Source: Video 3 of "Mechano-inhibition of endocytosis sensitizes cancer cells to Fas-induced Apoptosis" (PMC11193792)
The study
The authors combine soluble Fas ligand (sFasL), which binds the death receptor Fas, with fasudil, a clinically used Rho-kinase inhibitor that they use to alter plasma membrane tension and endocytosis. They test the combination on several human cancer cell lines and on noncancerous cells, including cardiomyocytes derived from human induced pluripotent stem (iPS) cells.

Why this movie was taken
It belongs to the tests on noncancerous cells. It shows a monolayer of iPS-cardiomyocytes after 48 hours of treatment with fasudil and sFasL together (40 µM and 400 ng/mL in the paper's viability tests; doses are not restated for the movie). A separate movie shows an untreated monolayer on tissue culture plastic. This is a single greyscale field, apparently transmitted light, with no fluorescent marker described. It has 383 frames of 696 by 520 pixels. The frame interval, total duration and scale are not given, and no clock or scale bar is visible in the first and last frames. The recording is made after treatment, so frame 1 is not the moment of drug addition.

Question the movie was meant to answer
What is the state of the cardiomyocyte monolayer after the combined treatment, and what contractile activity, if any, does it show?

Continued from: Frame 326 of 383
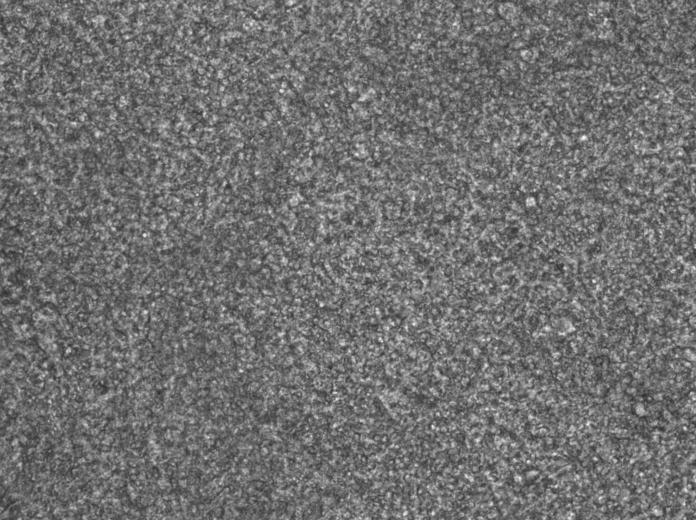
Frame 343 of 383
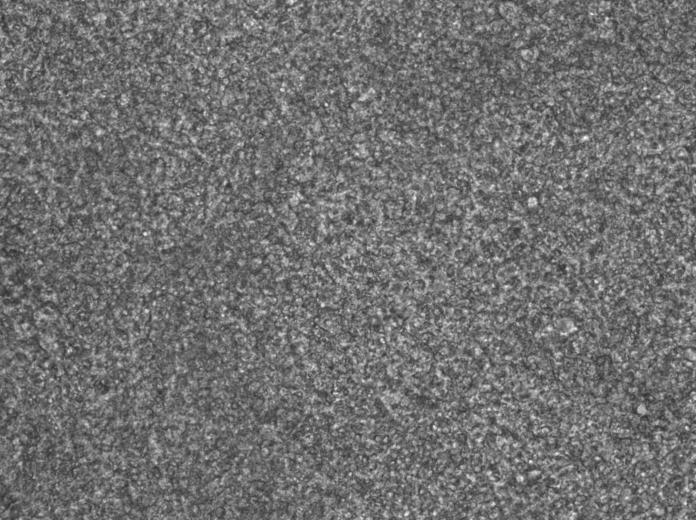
The treated cardiomyocyte sheet contracts, then lengthens slowly outward, adding another reversible cycle. At frame 327 the cells are already almost fully inward, a step that combines the rapid pull with a probable gap in the recording, so its true speed cannot be read here. They are innermost near frame 329, then creep out in small steps and by frame 343 are close to their outermost position. Far-side cells make a matching excursion, nearly as large.

The pull comes about 26 frames after the one at frame 301, which keeps the rhythm. Earlier strokes recorded without such a gap, as around frames 221 to 223, show that the pull is rapid in its own right, so a fast calcium-triggered shortening followed by slow lengthening still fits best. Sarcomeres and attachments appear functional, with no new rounding, blebbing or detachment visible.

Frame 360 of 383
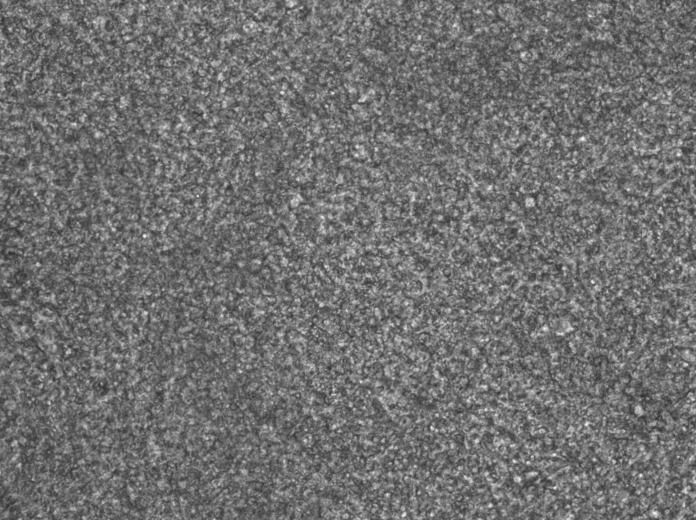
The treated cardiomyocyte sheet reaches its outward turn, contracts, and starts to relax. The rounded body and the bright landmarks around it are outermost at frames 345 to 346, drift gently inward, and are pulled rapidly over frames 351 to 353 to an innermost position held until about frame 356. By frame 360 they have begun to lengthen outward again. Far-side cells are pulled at the same frames and nearly as far. Outermost positions fall near frames 241, 269, 293, 320 and 345, 24 to 28 frames apart, a fairly steady rhythm.

The inward movement again consists of a gentle return and then a rapid pull, and only the rapid part is likely to mark calcium-triggered shortening. The texture beside the bright bodies returns to its inward-phase pattern, probably because the cells bunch, thicken or tilt. The turn and recovery fit working sarcomeres and intact attachments; no new rounding, blebbing or detachment is visible.

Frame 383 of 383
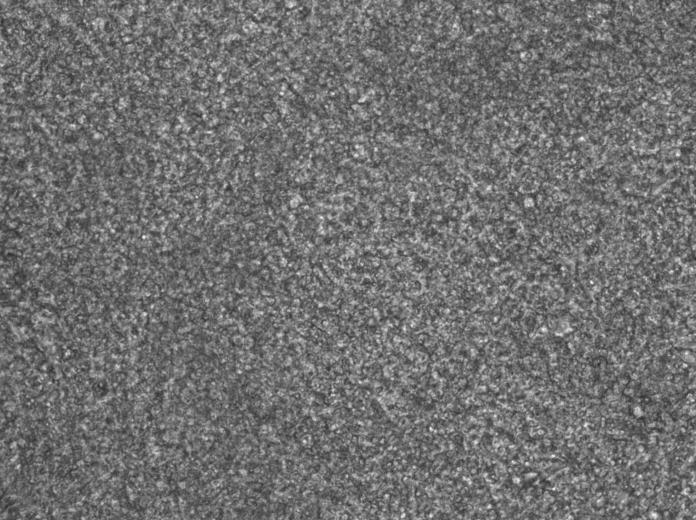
The treated cardiomyocyte sheet completes one last reversible cycle on schedule. The rounded body and its neighbouring bright landmarks move outward to frames 370 to 371, ease back until frame 378, and are pulled rapidly inward from frame 379, ending the movie at their innermost position. Far-side cells swing in step and nearly as far. The outward peak falls about 25 frames after the one near 345.

Across the movie, 15 rapid inward pulls, each followed by a slower outward glide to nearly the same extent, are best explained by spontaneous, calcium-driven contraction in a mechanically coupled sheet. Inward is the likelier active direction, though neighbours outside the field could contribute to either. Sarcomeres therefore probably still work after 48 hours of Rho-kinase inhibition and Fas ligation. The layer ends continuous, with no visible new rounding, blebbing or detachment. This one treated field cannot show whether rate or force differs from untreated cells, nor exclude sublethal injury or death before recording.

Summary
IPS-derived cardiomyocytes typically beat without external pacing. Pacemaker-like cells depolarise, gap junctions spread the action potential, calcium release switches sarcomeres on through troponin, and junctions pass the force through the sheet. Fas ligation could kill cells through caspase-8, although in other work Fas ligand had little or no effect on iPS-cardiomyocyte viability even when combined with doxorubicin (PMC5353581). Rho-kinase inhibition could lower non-muscle myosin tension, yet sarcomeric contraction can persist.

After 48 hours of treatment, this layer is continuous at frame 1 and still continuous at frame 383. It makes 15 beats of nearly constant size, with no decline. In each, cells all over the field are pulled in one direction within a few frames, glide back over about 15 frames, ease partly inward, and are pulled again. The pull reaches three to four times the speed of the glide, so it is the best candidate for active shortening. Recorded intervals are about 22 to 29 frames. Cells pass smoothly through intermediate positions, so faster beats mimicking this rhythm are unlikely. The isolated one-frame leaps (largest at frames 169, 287 and 327) are probably missing frames: they occur at any stage of the beat and land further along the usual path.

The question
The movie largely answers it. The treated monolayer is intact and beats spontaneously from beginning to end; frames 213 to 277 show it with the fewest gaps. Onset is shared across the field within about a frame, yet cells in different regions move in different directions and by different amounts, and their texture changes with each beat. That is strain in the sheet, not stage movement. No new rounding, blebbing or detachment appears.

Synchronous movement suggests electrical and mechanical coupling, but passive pulling would look similar. The untreated sheet moves by a similar distance per beat, so no gross loss of contraction is evident. Rate in seconds and force cannot be judged without a time base and a force measurement, and one field per condition cannot show equivalence. Sublethal injury, or loss of cells before recording, also remains possible.

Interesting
1. No rest between beats. The untreated sheet moves for about 30 frames and then lies still for about 25, whereas the treated sheet never stops. This comparison does not depend on the frame interval. Faster pacemaking that uses up the pause, slowed relaxation, or ordinary variation between cultures could explain it. I am confident of the difference between these two fields, not of its cause. Time-stamped calcium and motion imaging of untreated, fasudil-only, sFasL-only and combined cultures would test it.

2. Uneven strain. Both sides of the field travel far, along different directions, while the centre moves least, roughly half as far as the most mobile cells. In the inward phase part of the sheet near the rounded body's side shrinks by 2 to 3 percent in area while another part stretches by about 1 percent. Some cells may shorten while weaker or differently aligned neighbours are stretched. In other iPS-cardiomyocyte sheets, movement is synchronous and both contraction and relaxation have fast and slow phases (PMC7511828), as here. Confidence in the pattern is high, in its cause low; traction force microscopy with sarcomere labelling would help.

3. A steady pacemaker behind uneven intervals. Allowing for the missing frames, every cycle lasts about 28 to 31 frames, so most of the apparent irregularity probably comes from the recording. My confidence is moderate, because the number of missing frames is estimated from the beat's own shape. Electrode-array recording would settle it.

